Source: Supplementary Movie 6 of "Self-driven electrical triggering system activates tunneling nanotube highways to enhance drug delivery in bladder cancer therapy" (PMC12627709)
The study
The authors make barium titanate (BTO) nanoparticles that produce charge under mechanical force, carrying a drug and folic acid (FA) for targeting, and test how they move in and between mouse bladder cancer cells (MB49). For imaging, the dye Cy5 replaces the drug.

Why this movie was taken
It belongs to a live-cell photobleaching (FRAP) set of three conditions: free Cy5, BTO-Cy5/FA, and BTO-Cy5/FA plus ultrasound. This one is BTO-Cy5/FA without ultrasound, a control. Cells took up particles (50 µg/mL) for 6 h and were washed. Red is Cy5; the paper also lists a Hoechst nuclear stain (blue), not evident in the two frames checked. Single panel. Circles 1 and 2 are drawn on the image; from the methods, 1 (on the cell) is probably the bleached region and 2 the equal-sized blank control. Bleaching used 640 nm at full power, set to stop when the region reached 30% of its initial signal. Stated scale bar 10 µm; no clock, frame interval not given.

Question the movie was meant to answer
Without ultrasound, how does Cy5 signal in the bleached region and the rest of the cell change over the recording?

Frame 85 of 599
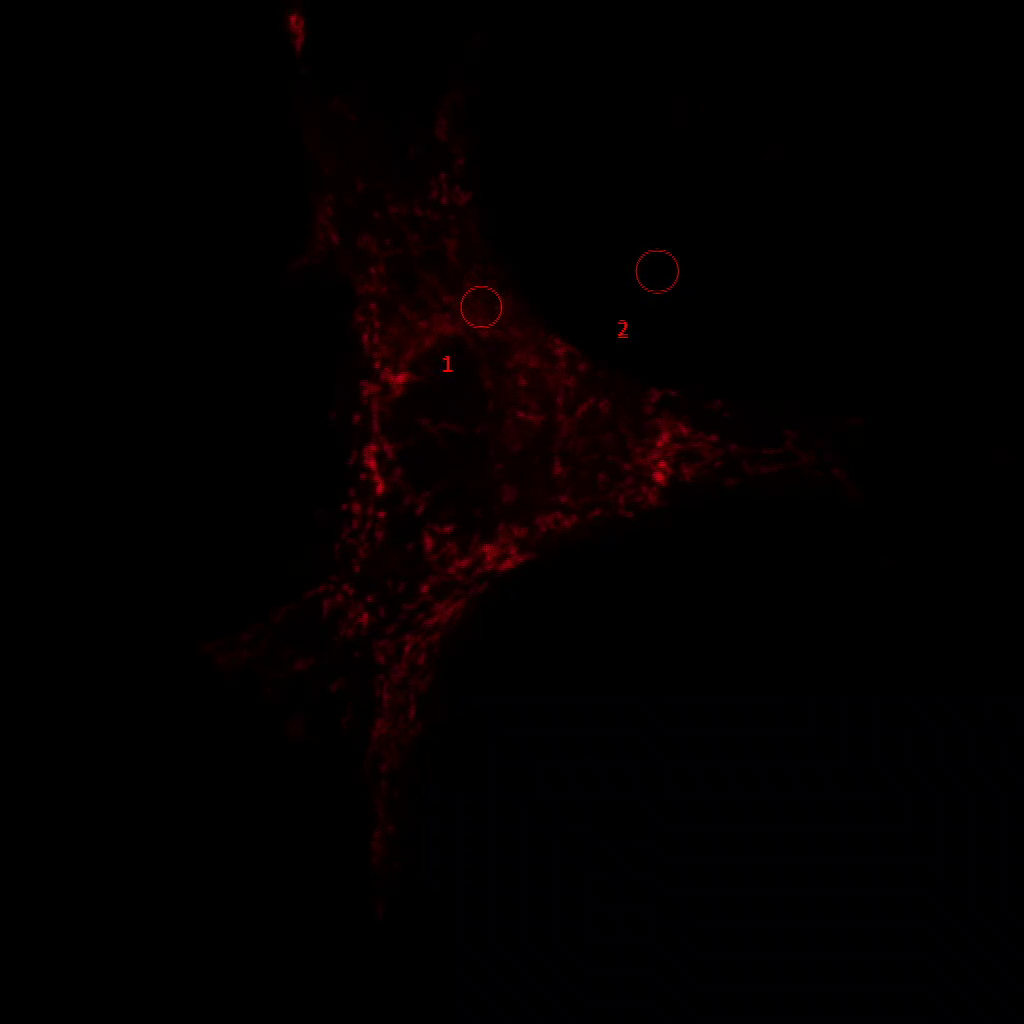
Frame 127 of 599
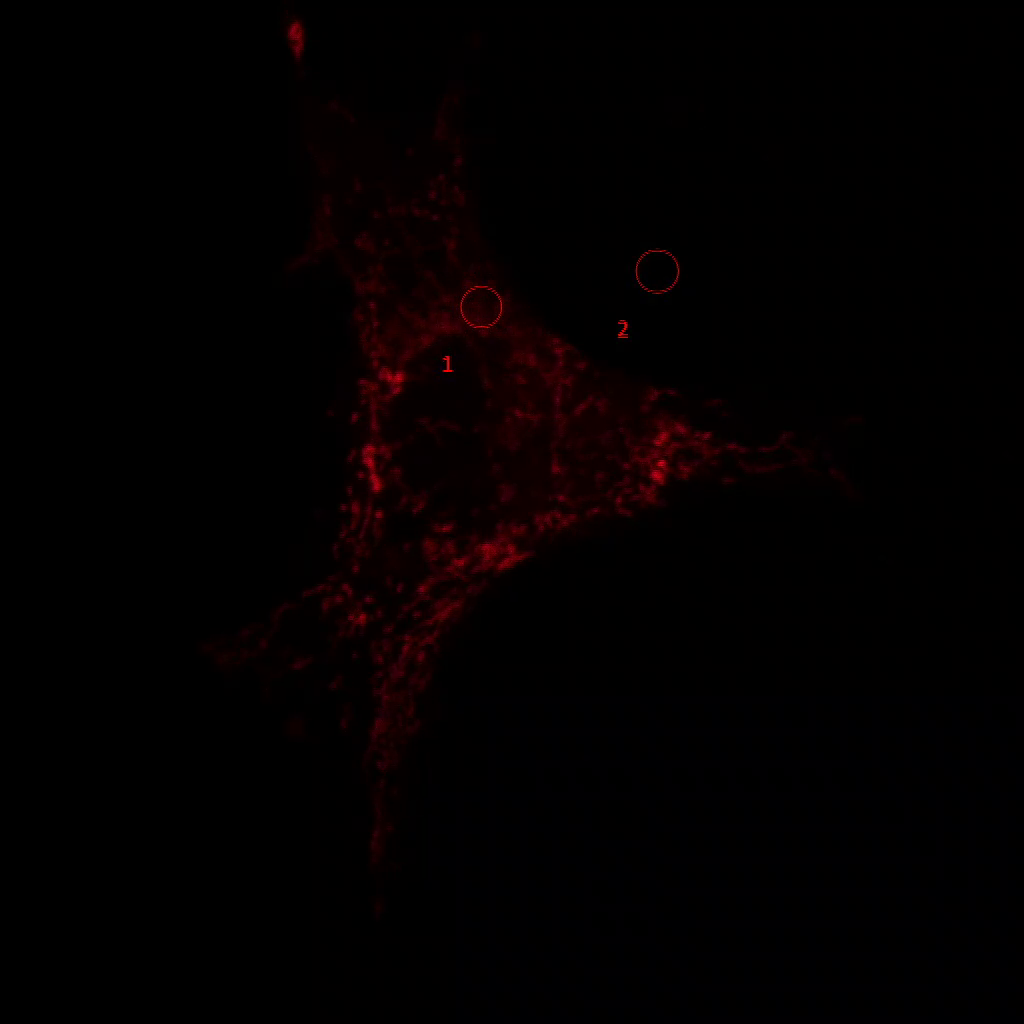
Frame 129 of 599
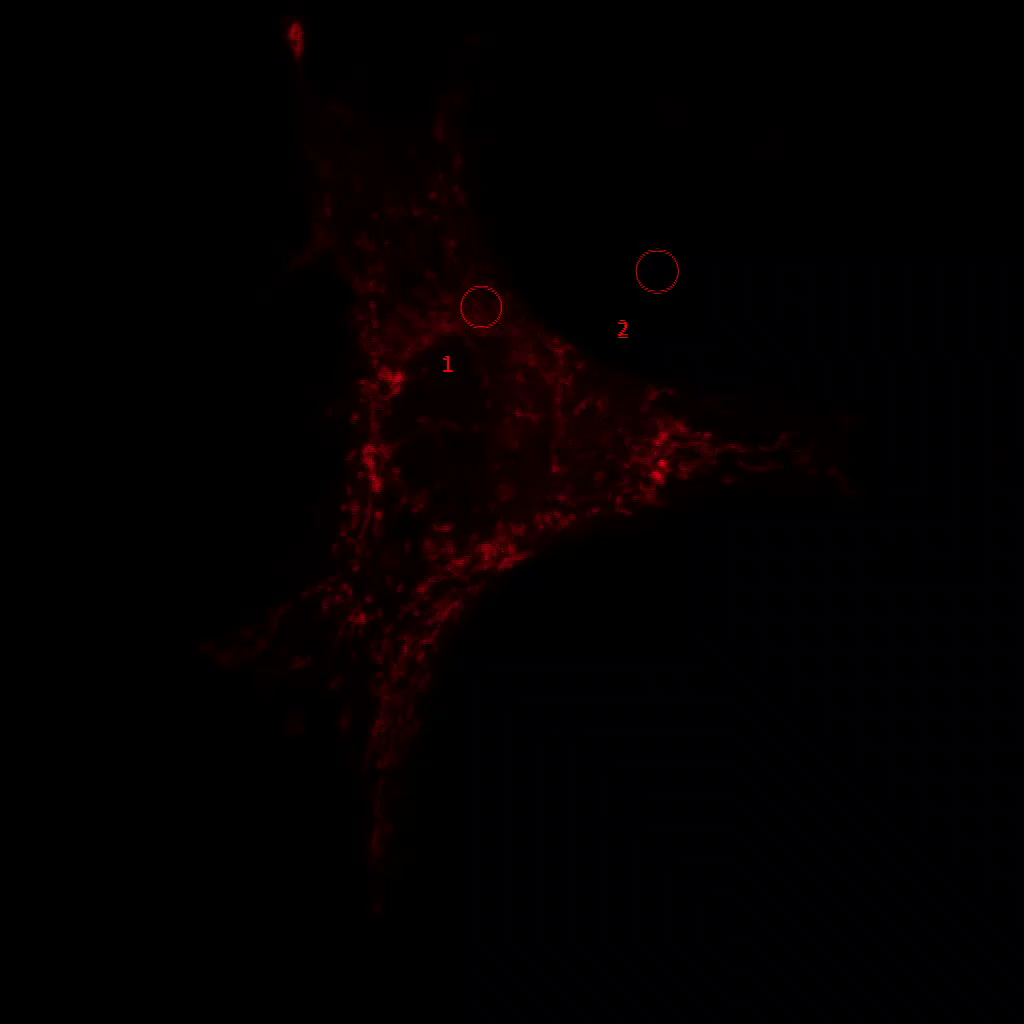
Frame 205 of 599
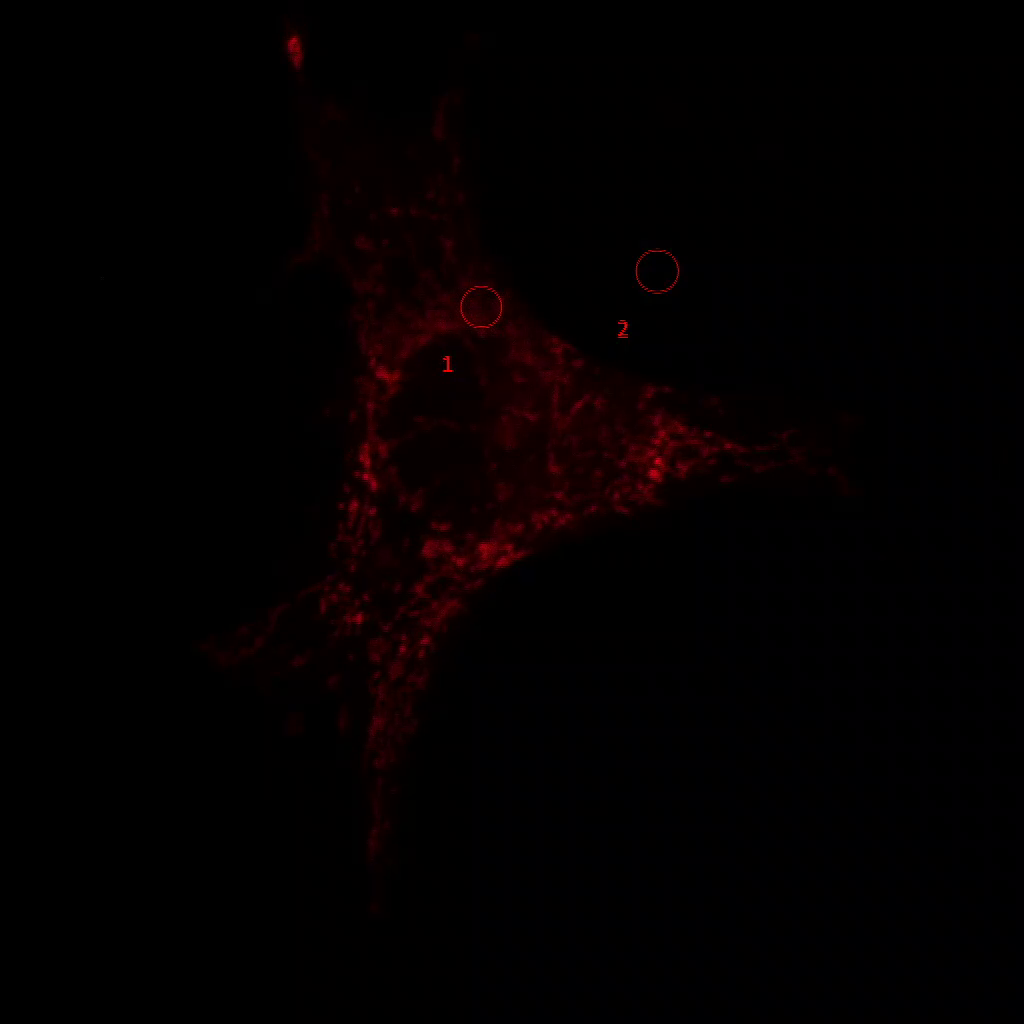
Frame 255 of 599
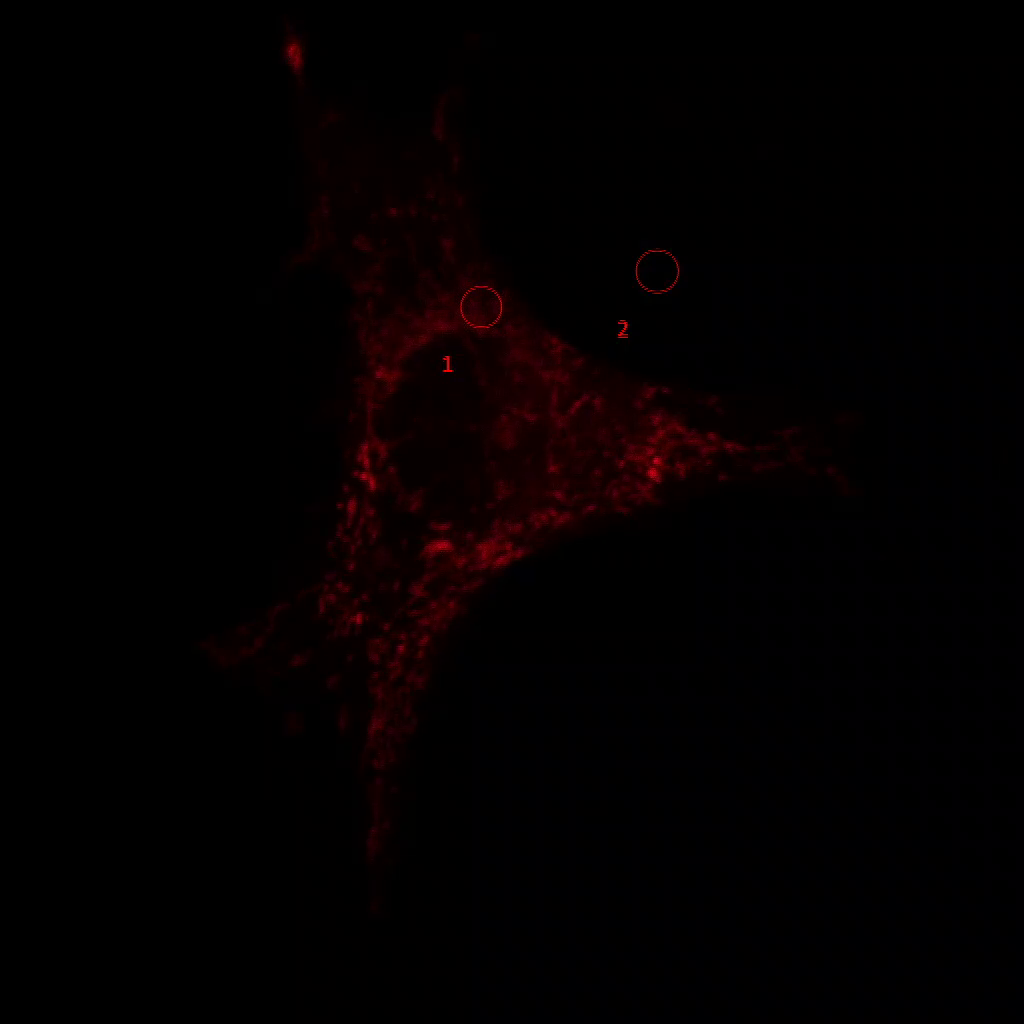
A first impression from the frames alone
A stationary Cy5 patch appears beside the nucleus and outlasts other stores. Seen in frames: no distinct patch at frame 1, a hazy one by about frame 205, a distinct lobed one by 333, still there at 599. The notes estimate a sixfold gain, more than the surrounding cytoplasm, and it keeps its brightness while most grains fade. Established: the centrosome, Golgi and pericentriolar recycling compartment often sit beside the nucleus, facing the larger cytoplasmic area, and cyanine-like lipophilic dyes can collect in Golgi membranes. Inference: dye or cargo leaving other organelles may be partitioning into a second compartment during the recording. Because no stream of grains visibly enters, transfer through haze or small vesicles is more likely than large carriers. A structure drifting into focus would look similar.

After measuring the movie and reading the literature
Dye patch beside nucleus brightens after bleaching
In one cancer cell, a small round patch at the edge of the nucleus slowly brightened after a laser bleached a nearby spot, ending about twice as bright as its surroundings while red dye haze spread; where the dye came from, and whether focus changed, were not tested.

What would settle this comes first: there is no z-stack, unbleached control or organelle marker, and the focus gauge I tried was inconclusive. The cause and the patch's identity are therefore untested.

The patch itself is real in the one cell filmed. It is a lobed structure about 2.8 µm across at the cytoplasmic side of the Cy5-dark nucleus. The cell shifts about 12 pixels, so a fixed window inflates the gain to nearly seven-fold. Registered, the patch rises 4.6-fold, its surroundings 2.9-fold and nearby cytoplasm 2.4-fold. It is slightly brighter than its surroundings from the start, becomes visible by frames 42-90, and stays bright.

The most informative result is its relation to the haze. Their ratio climbs to about two by frame 222 and then stays roughly flat while both keep rising and later level off. That is expected if mobile dye equilibrates with a compartment holding about twice as much. The rise follows the bleach: circle 1 falls from frame 5, and the patch is clearly up by frame 23, although compression blurs onset. Thread contrast falls while mean signal rises.

Several measurements point the other way. The early patch is flatter, later shrinks somewhat, and resembles its final form poorly before frame 90, so focus change remains a serious rival at about 30%. No matching patch was recognised in 2 of 2 other cells. Free Cy5 also gains haze, but its processes go from blurred to sharp, suggesting refocusing, and its bleached spot refills little. The ultrasound cell loses mean signal and shows no sustained contrast fall.

Identity is open. The Hoechst panel shows the nucleus extending, more dimly, beyond the dark Cy5 oval, with the patch at a Hoechst-poor gap near that boundary. A Golgi or centrosomal region in a nuclear notch fits, and so does a nucleolus.

The paper plots only the bleached region, and no passage read mentions the patch. Its text says control fluorescence is unlikely to recover, yet its bar for this cell is about 73%; refilling by released dye is one untested reason.

The nearest paper opened shows a cationic probe moving from mitochondria to nucleoli as potential falls; a second shows similar leakage, and Cy5 from a nanocarrier can sit in mitochondria. What is left is one unreplicated example of a known kind, useful as a caution when reading FRAP of Cy5-labelled particles.

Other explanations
Focus or z drift of an already bright structure (about 30%). For: 12 px lateral movement, flatter profile at frame 42, shrinking area, low early correlation with the final image, a faint thread over the nucleus gone by ~333 and a changed nuclear outline, visible refocusing in the free-Cy5 movie. Against: profile broadly similar from frame 90 to 594, ratio flattens and follows haze, rise follows the bleach in time. Not excluded.
Nucleolus as the compartment (a version of the best reading, about 15% overall). For: the Hoechst panel has a bright part to x~510 and a dimmer part to x~563, so the patch falls at the boundary or in a Hoechst-poor gap (read by eye, +/-10 px); mitochondrial cations can move to nucleoli. Against: dark nucleoplasm borders only its left side.
Selective delivery by vesicles or particles (about 10%). Against: no stream recognised and the patch follows haze; not formally tracked.
Codec or fixed-mask artefact as the whole effect (under 5%). It explains the inflated 6.8x and small steps, not the registered 4.6x.
General bleaching of everything else (under 5%). Against: the patch rises in absolute value.

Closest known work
Nearest: PMC9599583 (opened). A cationic probe, PQ, moves from mitochondria through cytosol to nucleoli as membrane potential falls. Same: haze and a second site brightening. Differs: other dye, chemical or oxidative depolarisation, nucleoli identified.
PMC6383331 (opened): short-chain mitochondrial probes lose their pattern with CCCP; one stains nucleolus, one cytoplasmic dots. Differs: not Cy5, no laser.
PMC13486756 (opened): Cy5 cargo from a nanocarrier colocalises with mitochondria, little with lysosomes, and lowers membrane potential. Differs: siRNA carrier, no bleaching, no patch.
PMC10627182 (opened): far-red potential dye and laser-flash mitochondrial depolarisation. Differs: no juxtanuclear sink in passages read.
PMC5386467 (opened): a cationic cyanine made more toxic by laser light. Differs: no patch in passages read.
PMC2376781 (abstract only): Foscan in ER/Golgi.
Left as new: only one unreplicated example, in one cell, of a juxtanuclear patch rising with haze during FRAP of Cy5-labelled particles.

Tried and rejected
Fixed-mask patch gain: biased by ~12 px drift. Centroid tracking backwards: captured by a neighbouring thread before frame ~150. Half-rise map for a front: no ordered front evident, drift-contaminated. Rod width as focus gauge: noisy (8-17 px), inconclusive. Unregistered bright-pixel fading: partly drift, so not used as proof of dye loss. Blob-gain search across movies: recovered the known patch at (499,429) only third, behind overlay label and circle, so weak evidence of absence elsewhere. Free Cy5 as a clean redistribution control: downgraded, because that movie appears to refocus. Two scripts failed (17 in part, 23) and were rerun (25).

